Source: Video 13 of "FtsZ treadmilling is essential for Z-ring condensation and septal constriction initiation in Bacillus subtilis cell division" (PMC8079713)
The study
The authors image living, rod-shaped Bacillus subtilis to ask what treadmilling of FtsZ filaments does at each stage of division. FtsZ is a tubulin-like protein that assembles at mid-cell into a band, the Z-ring. Treadmilling means filaments grow at one end and shrink at the other.

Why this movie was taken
It belongs to the experiments in which cells are given the FtsZ inhibitor PC190723 (PC19), used to stop treadmilling, while division is followed. The strain should be SH130, with FtsZ-GFP expressed from its native locus; the single grey channel shows FtsZ-GFP. Cells lie flat in a microfluidic chamber with continual flow, probably in rich medium at 37 °C; plain medium is replaced by medium with PC19 (10 µM). One panel. The clock reads hours:minutes, from -00:33 to 00:46, about 1 min per frame; zero is probably the arrival of the drug. "+PC19" marks treatment. Scale bar 5 µm. The video has no detailed caption, so strain and conditions are inferred from the text.

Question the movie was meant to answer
What happens to FtsZ-GFP and to Z-rings at different stages of division after PC19 is added?

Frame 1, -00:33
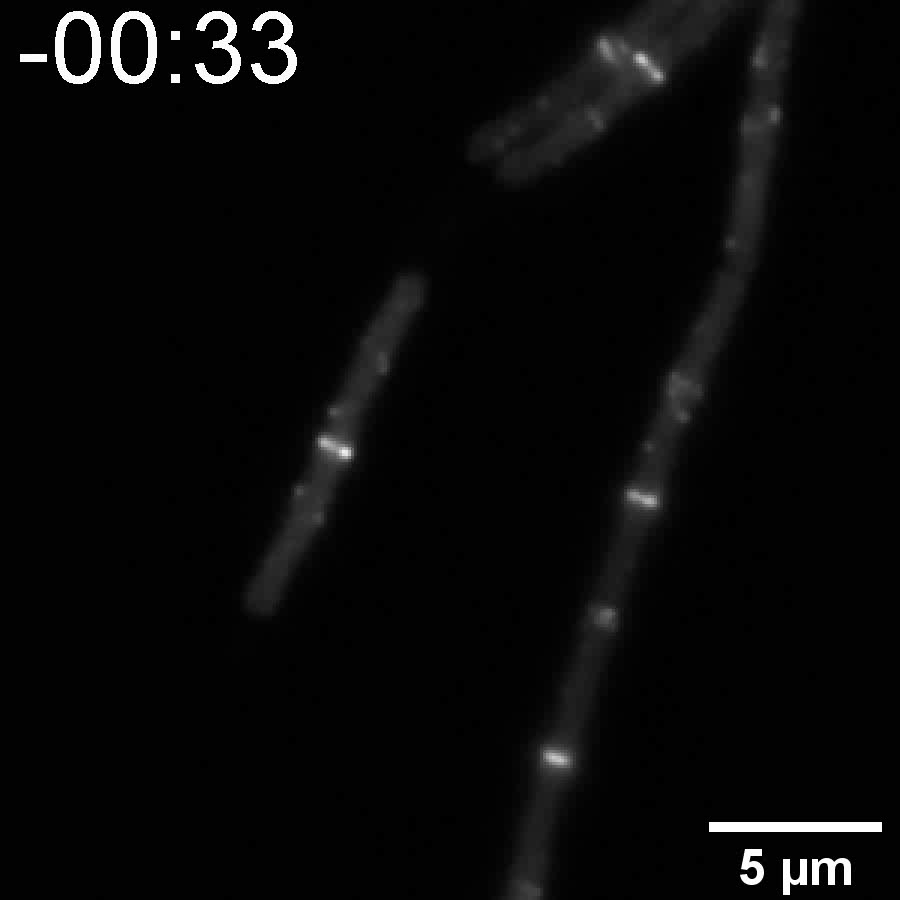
FtsZ in these rod-shaped *B. subtilis* cells is shared between a dispersed pool, which gives the dim FtsZ-GFP signal along each cell, and membrane-associated filaments, which appear as spots and bands. Known work shows that GTP-driven treadmilling moves these filaments around the cell circumference. With partner proteins, they condense from a loose array into a tight Z-ring, which recruits the septal wall synthesis machinery; the ring then narrows as the septum grows inward. PC19 stabilises FtsZ polymers and stops treadmilling, so adding it asks which of these stages still needs filament motion.

Thirty-three minutes before time zero, the untreated cells occupy several stages at once. The isolated rod, about 10 µm long, has a condensed Z-ring at its middle, seen edge-on as a band across its width, with a few fainter FtsZ assemblies on either side. In the long chain, two sites hold compact rings, while another holds a looser cluster of patches, probably a ring still assembling. A small, dimmer focus between the two compact rings could be a late, constricted ring or a remnant at a finished septum. Without a membrane or wall marker, septa cannot be identified, and a single frame cannot show treadmilling.

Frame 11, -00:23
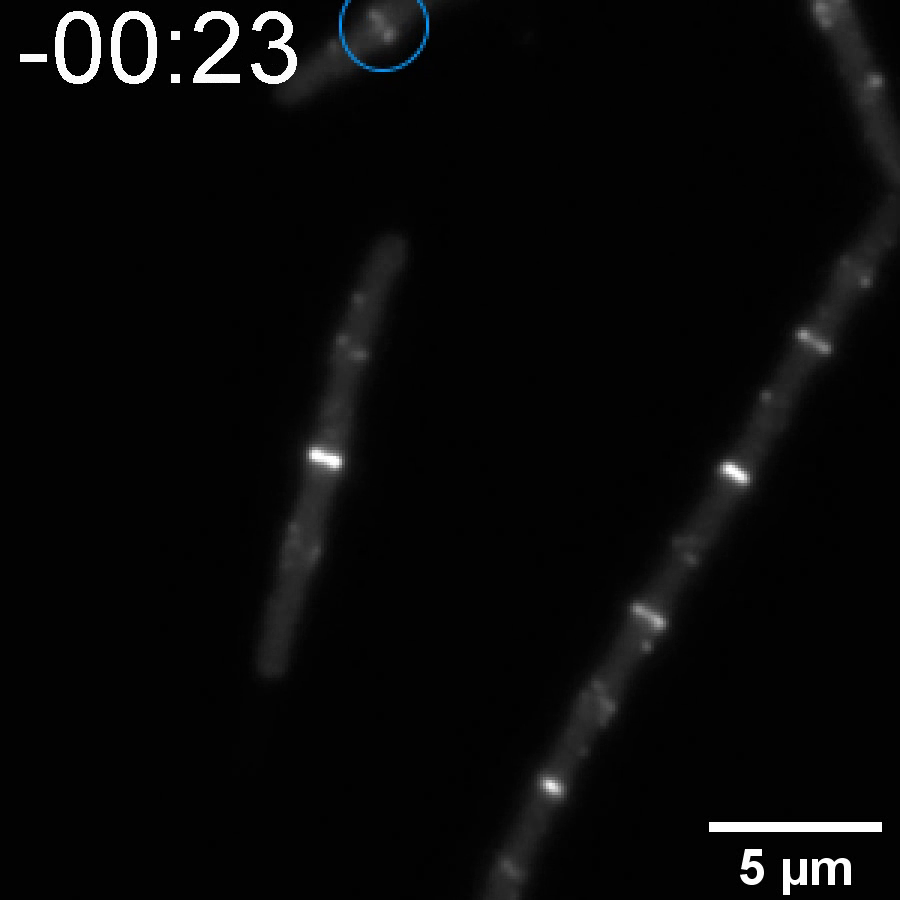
Before the drug, FtsZ is condensing at new division sites while older rings mature, as expected if filament motion is intact. In the chain, the loose cluster tightens within about 7 minutes into a sharp ring across the cell's width. The dim focus between the two compact rings also becomes a full-width ring, so it was an early assembly, not the late ring or remnant suggested earlier. On either side, the older rings become shorter across the cell, the lower one nearly a spot, consistent with constriction around ingrowing septa. The upper one brightens too, perhaps because FtsZ is concentrated into a smaller circumference.

The isolated rod lengthens from roughly 10.7 to 13 µm, so growth continues. Its mid-cell ring intensifies, and shifting FtsZ patches gather roughly halfway along each future daughter, probably preparing the next division sites. The circled site in the neighbouring cell is still a loose cluster. Minute-scale sampling shows reorganisation but cannot resolve treadmilling itself.

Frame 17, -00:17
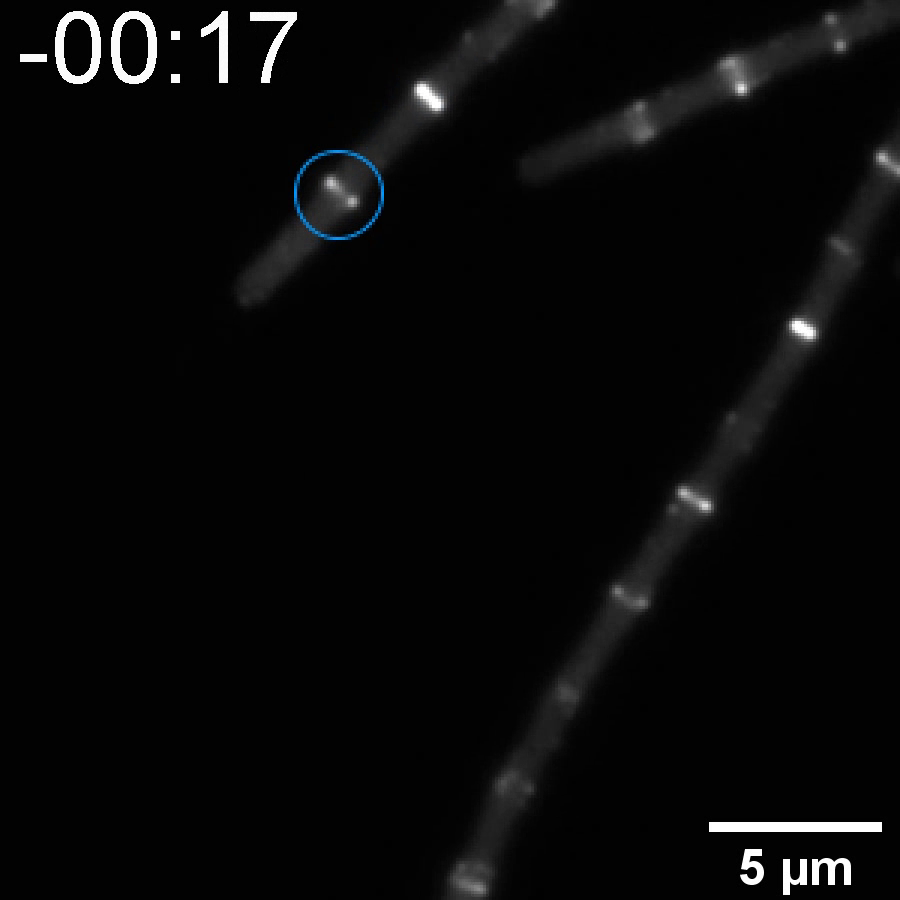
Division is turning over normally before the drug: FtsZ leaves a finishing site while it condenses at the next ones. In the chain, the nearly closed ring fades within about two minutes to a dim focus, best explained by filament disassembly as constriction ends, although septum closure cannot be confirmed without a wall or membrane marker. This supports the earlier reading of a late, constricting ring. Its freed subunits probably rejoin the shared pool. The neighbouring loose cluster narrows into a band with two edge spots, as expected for a ring viewed side-on.

The circled site alternates between patchy and band-like forms before reaching a similar shape, so condensation is not a smooth process. The brightest ring in the chain persists, with little further narrowing. Spacing between two established rings grows from about 4.8 to 5.8 µm, while faint, changing patches gather midway, probably early division sites. The isolated rod leaves the field between consecutive frames, so its division cannot be followed.

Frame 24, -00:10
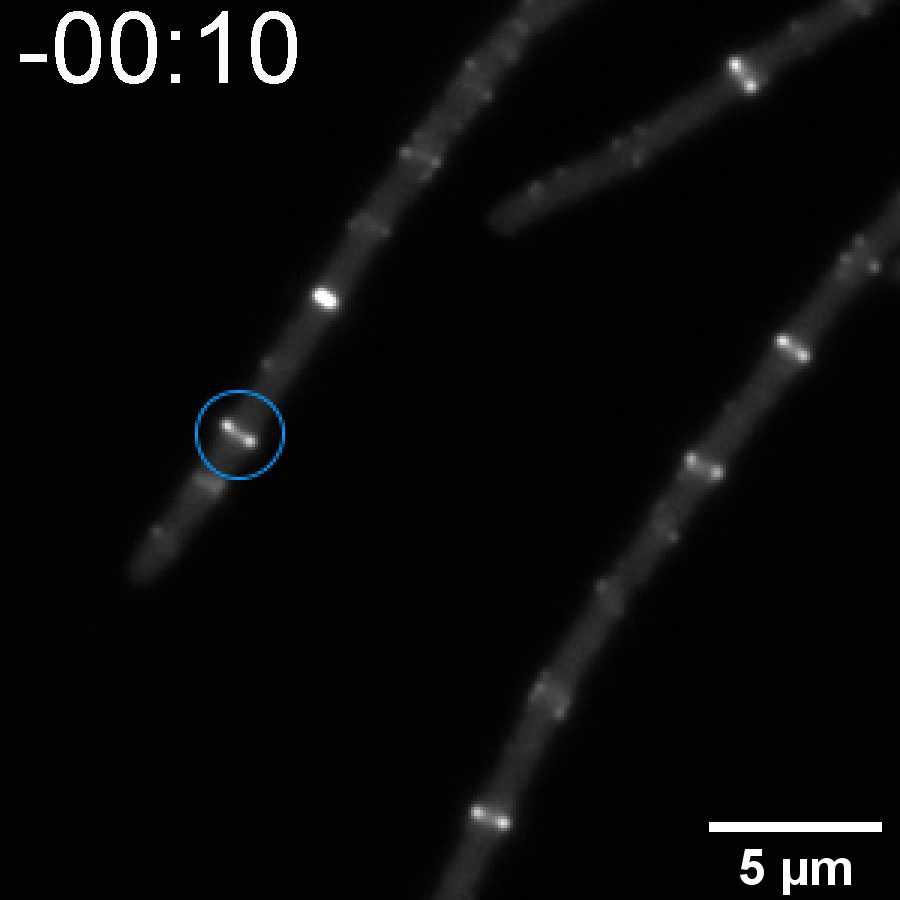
Between about 17 and 10 minutes before the drug, growth and division stay coupled: cells elongate while FtsZ condenses at some sites and keeps rearranging at others. The circled ring persists as a compact, full-width band, as expected for a condensed ring that has not yet begun detectable constriction. Its brighter neighbour shortens across the cell by about a third, from roughly 0.7 to 0.5 µm after allowing for blur, so this site is clearly constricting. The distance between them grows from about 3.8 to 4.6 µm, and faint, shifting FtsZ patches appear in the growing regions on either side of the circled ring.

In the chain, the loose assembly at the lower end tightens into a compact ring, while the next one briefly sharpens and then becomes patchy again. In the neighbouring cell, one broad assembly tightens, but the other disperses into small patches. Early assemblies therefore seem reversible, probably because treadmilling filaments have not yet been bundled securely. The chain's brightest ring leaves the field, so its closure cannot be followed.

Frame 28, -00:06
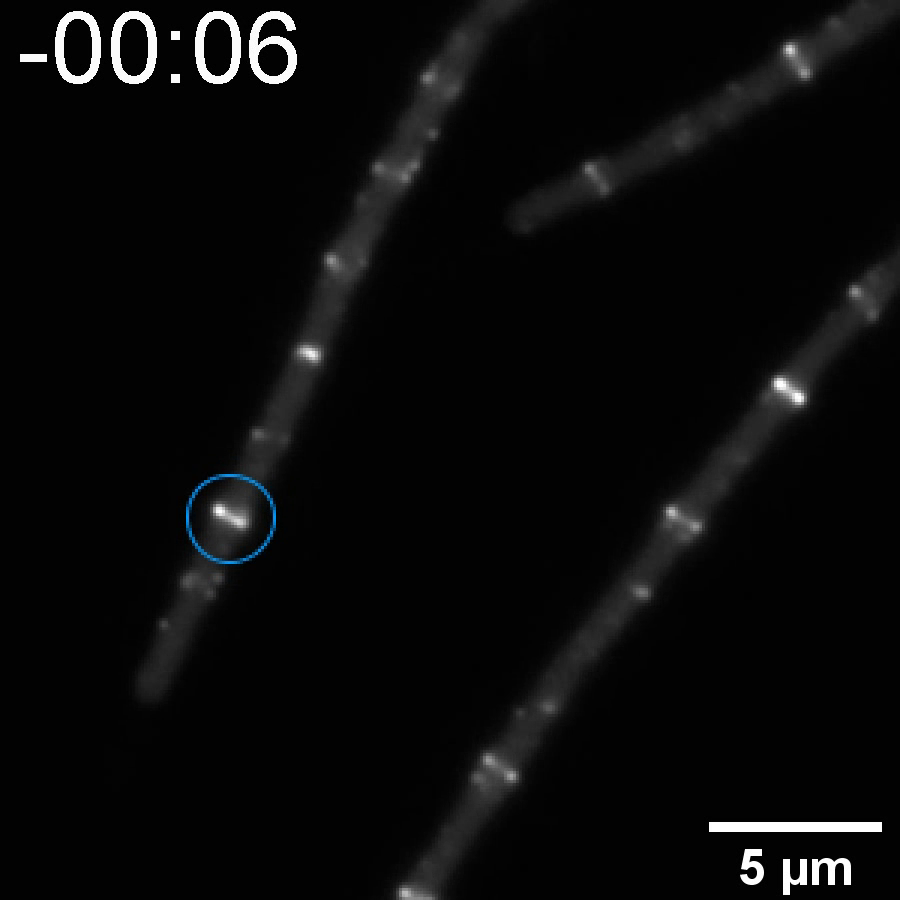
Before the drug, FtsZ assemblies still form and loosen within minutes, while condensed rings hold together. The circled ring stays compact and close to full width, so any constriction there is still too small to be sure of. Its brighter neighbour dims progressively, losing nearly half its signal over these four minutes as it narrows towards a spot, which fits FtsZ leaving a late, constricting ring. As the cell elongates, the two sites move apart from about 4.6 to 5.2 µm, and FtsZ forms faint edge spots almost exactly midway between them, probably a nascent division site.

On the circled ring's other side, a weak assembly tightens into a band for about a minute, then breaks up again, supporting the idea that early assemblies are reversible until filaments are securely bundled. Near the free pole of the upper cell, by contrast, loose patches condense into a band within about one minute. The brightest ring in the longer neighbouring chain intensifies by about a quarter but keeps its full width, so it is gaining FtsZ without detectable constriction yet.

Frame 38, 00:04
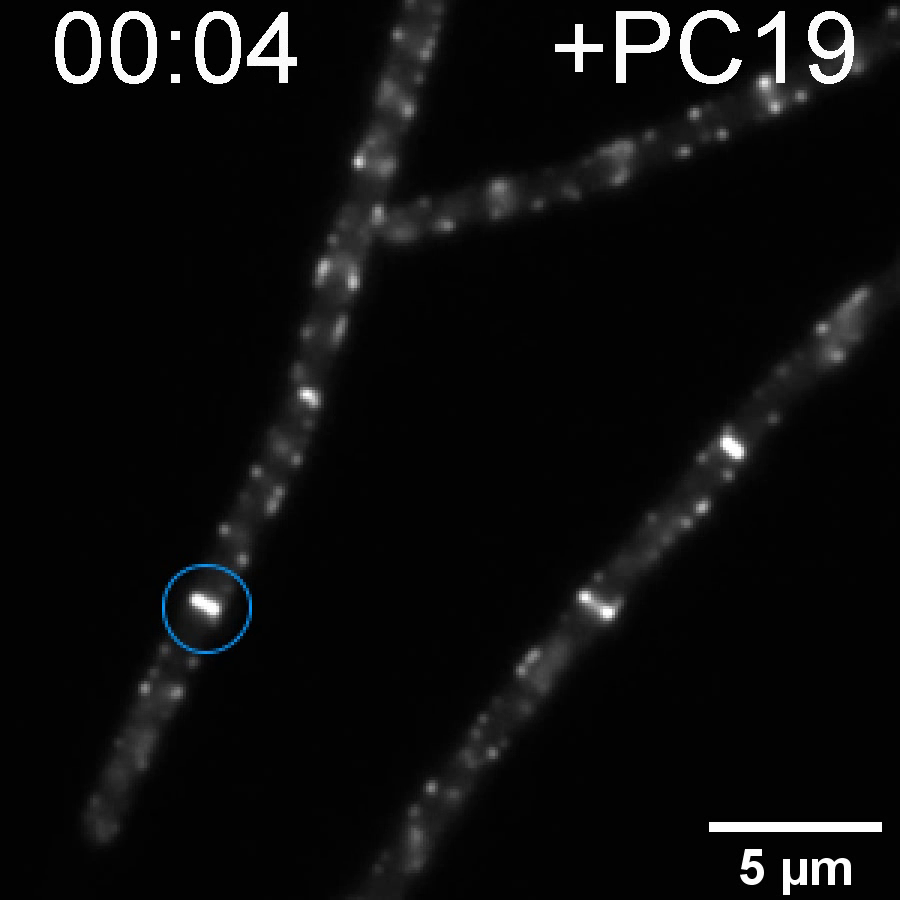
PC19 redistributes FtsZ almost at once: by clock 00:01, foci dot the lengths of all the cells and the dispersed signal between them falls. This fits PC19's known stabilisation of FtsZ's assembly-competent form, probably nucleating many short polymers from the soluble pool. By 00:04 some foci have become patches or short streaks, including some along the cell axis, suggesting that filaments persist or bundle without condensing at division sites.

Stage matters. The nascent band midway between the circled ring and its neighbour was visible just before treatment but is lost among scattered foci. The chain's brightest (upper) ring was already constricting before the drug, shortening from about 1.0 to 0.8 µm across the cell by 00:00 including blur, and to 0.76 µm by 00:04. The circled ring lost about a tenth of its width before 00:00, so it had probably just begun. The chain's lower ring, tightened along the cell axis by −00:02, stays full-width. All three brighten with the drug, probably capturing added polymer. The full-width ring in the neighbouring cell, whose tip abuts the circled chain, instead becomes surrounded by foci, although the label partly hides it.

The circled ring's neighbour dimmed to a remnant before the drug, but FtsZ reaccumulates there as a small focus afterward. Chain ring spacing grows only from about 5.7 to 6.0 µm after 00:00, roughly half the earlier pace, so elongation slows briefly; the drug or the medium switch could be responsible.

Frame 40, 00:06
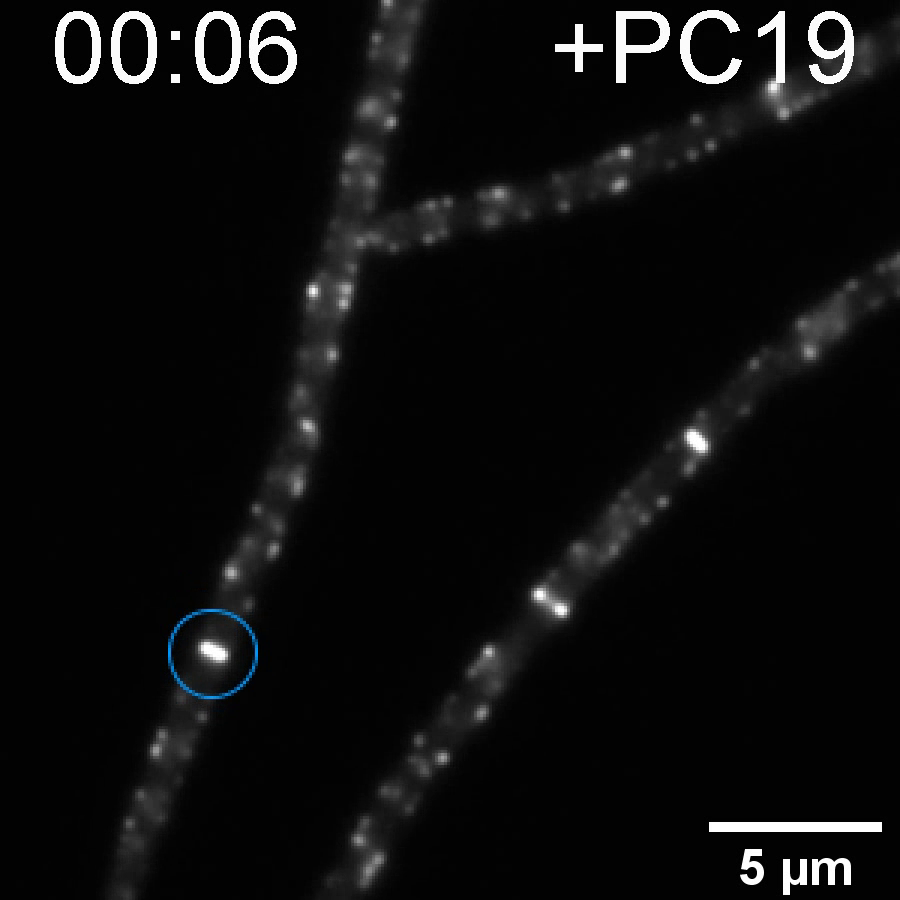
PC19 now separates FtsZ sites by maturity: loose assemblies stay dispersed or break into foci, while the condensed rings in the circled cell and chain hold. In the neighbouring cell whose tip abuts the circled chain, patches across the cell width resolve into separate edge spots. Below the lower ring of the chain, an axial streak brightens briefly, then becomes foci around a weaker patch. No new ring condenses, as expected if early assembly needs treadmilling to bring filaments together, though two minutes is short and motion itself is unresolved.

The circled ring and both chain rings remain compact and bright. The circled ring shortens from about 0.9 to 0.8 µm across the cell including blur, so its constriction continues after the drug. The lower chain ring keeps two edge spots with no clear narrowing. The small focus at the circled ring's neighbour weakens but still holds more FtsZ than just before treatment, so FtsZ exchanges at, or flickers around, this late site without leaving it. Chain ring spacing grows from about 6.0 to 6.3 µm, so elongation continues without new ring formation.

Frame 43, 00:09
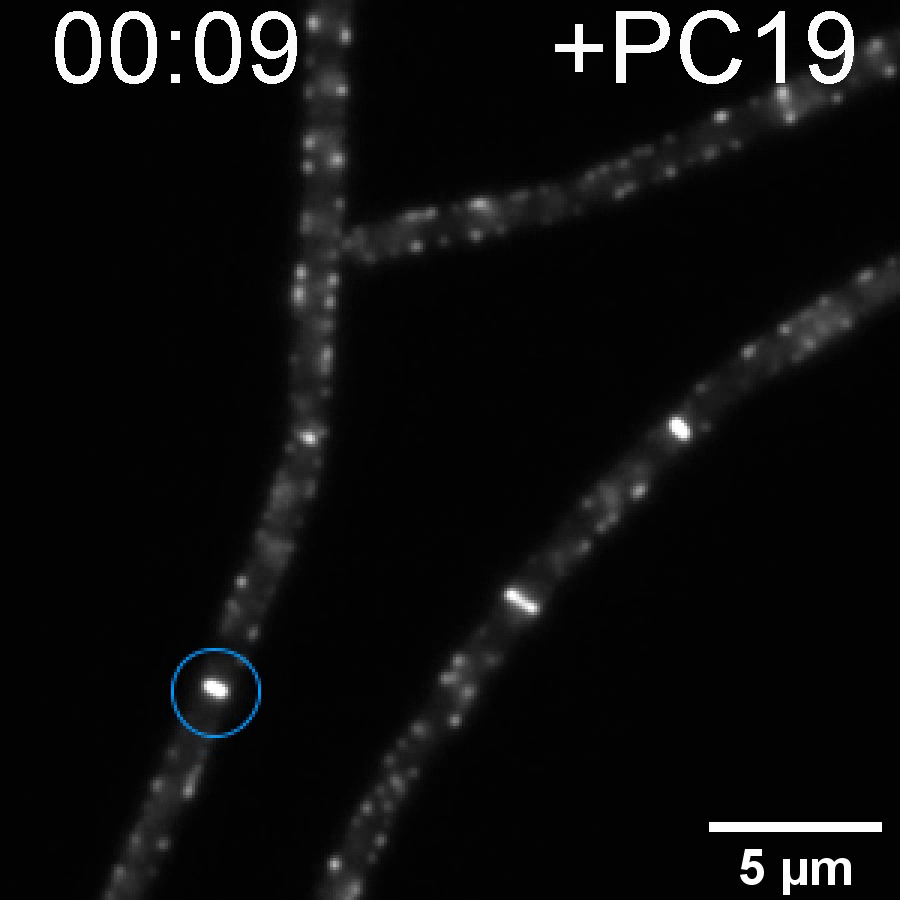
PC19 still blocks new ring assembly while existing rings keep maturing. In the chain, the lower ring fills in from two edge spots into a bright, continuous bar. It stays close to full width, so this is more FtsZ or tighter packing rather than clear constriction; perhaps it recruits drug-stabilised filaments, or filaments already present bundle more closely. The circled ring keeps shortening across the cell, from roughly 0.8 to 0.7 µm including blur, so the septum is probably growing inward at this site. The chain's upper ring also narrows a little, from about 0.74 to 0.67 µm, continuing the constriction that began before the drug. The ring in the neighbouring cell behaves differently: as it emerges from behind the label it is an uneven, dimmer band with foci around it, so not every full-width ring stays condensed.

Elsewhere, FtsZ stays scattered as foci, edge spots and a few axial streaks. Midway between the circled ring and its neighbour, hazy patches shift without condensing, even as those sites move from about 7.0 to 7.7 µm apart. Chain ring spacing also grows, from about 6.3 to 6.8 µm, so growth continues without new rings. The neighbour's focus persists as a compact spot of varying brightness.

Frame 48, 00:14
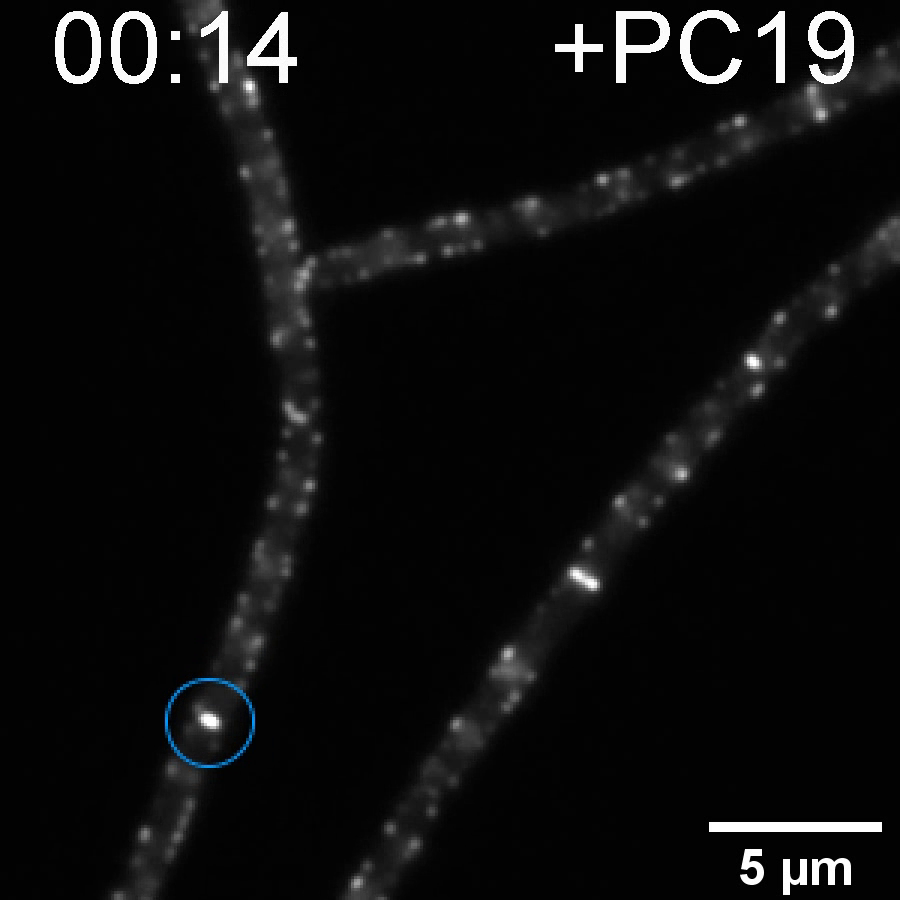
Established rings keep constricting under PC19, so once constriction is under way the septal machinery probably no longer needs FtsZ treadmilling. Other work agrees: in B. subtilis under 10 µM PC190723, the septal synthase PBP2B still moves processively, though more slowly (PMC10994842). The chain's upper ring, which has been narrowing since before the drug, shrinks from a short bar to a compact, dimmer spot with about half its earlier signal. It is probably losing FtsZ as its circumference closes, so the drug does not trap all FtsZ in late rings. The circled ring shortens from about 0.7 to 0.55 µm across the cell including blur. The lower chain ring also shortens slightly from 00:12, from just over 1.0 µm to a little under, perhaps beginning constriction after treatment, though this is near the resolution limit.

In the neighbouring cell, by contrast, the formerly compact ring remains an uneven pair of edge foci that neither narrows nor re-forms a bar. The circled ring's neighbour weakens, then becomes a short, curved streak, possibly residual filaments following a new pole or septum.

Elongation continues, with chain ring spacing growing from about 6.8 to 8.0 µm. Yet the FtsZ between those rings stays scattered, so the block remains at condensation.

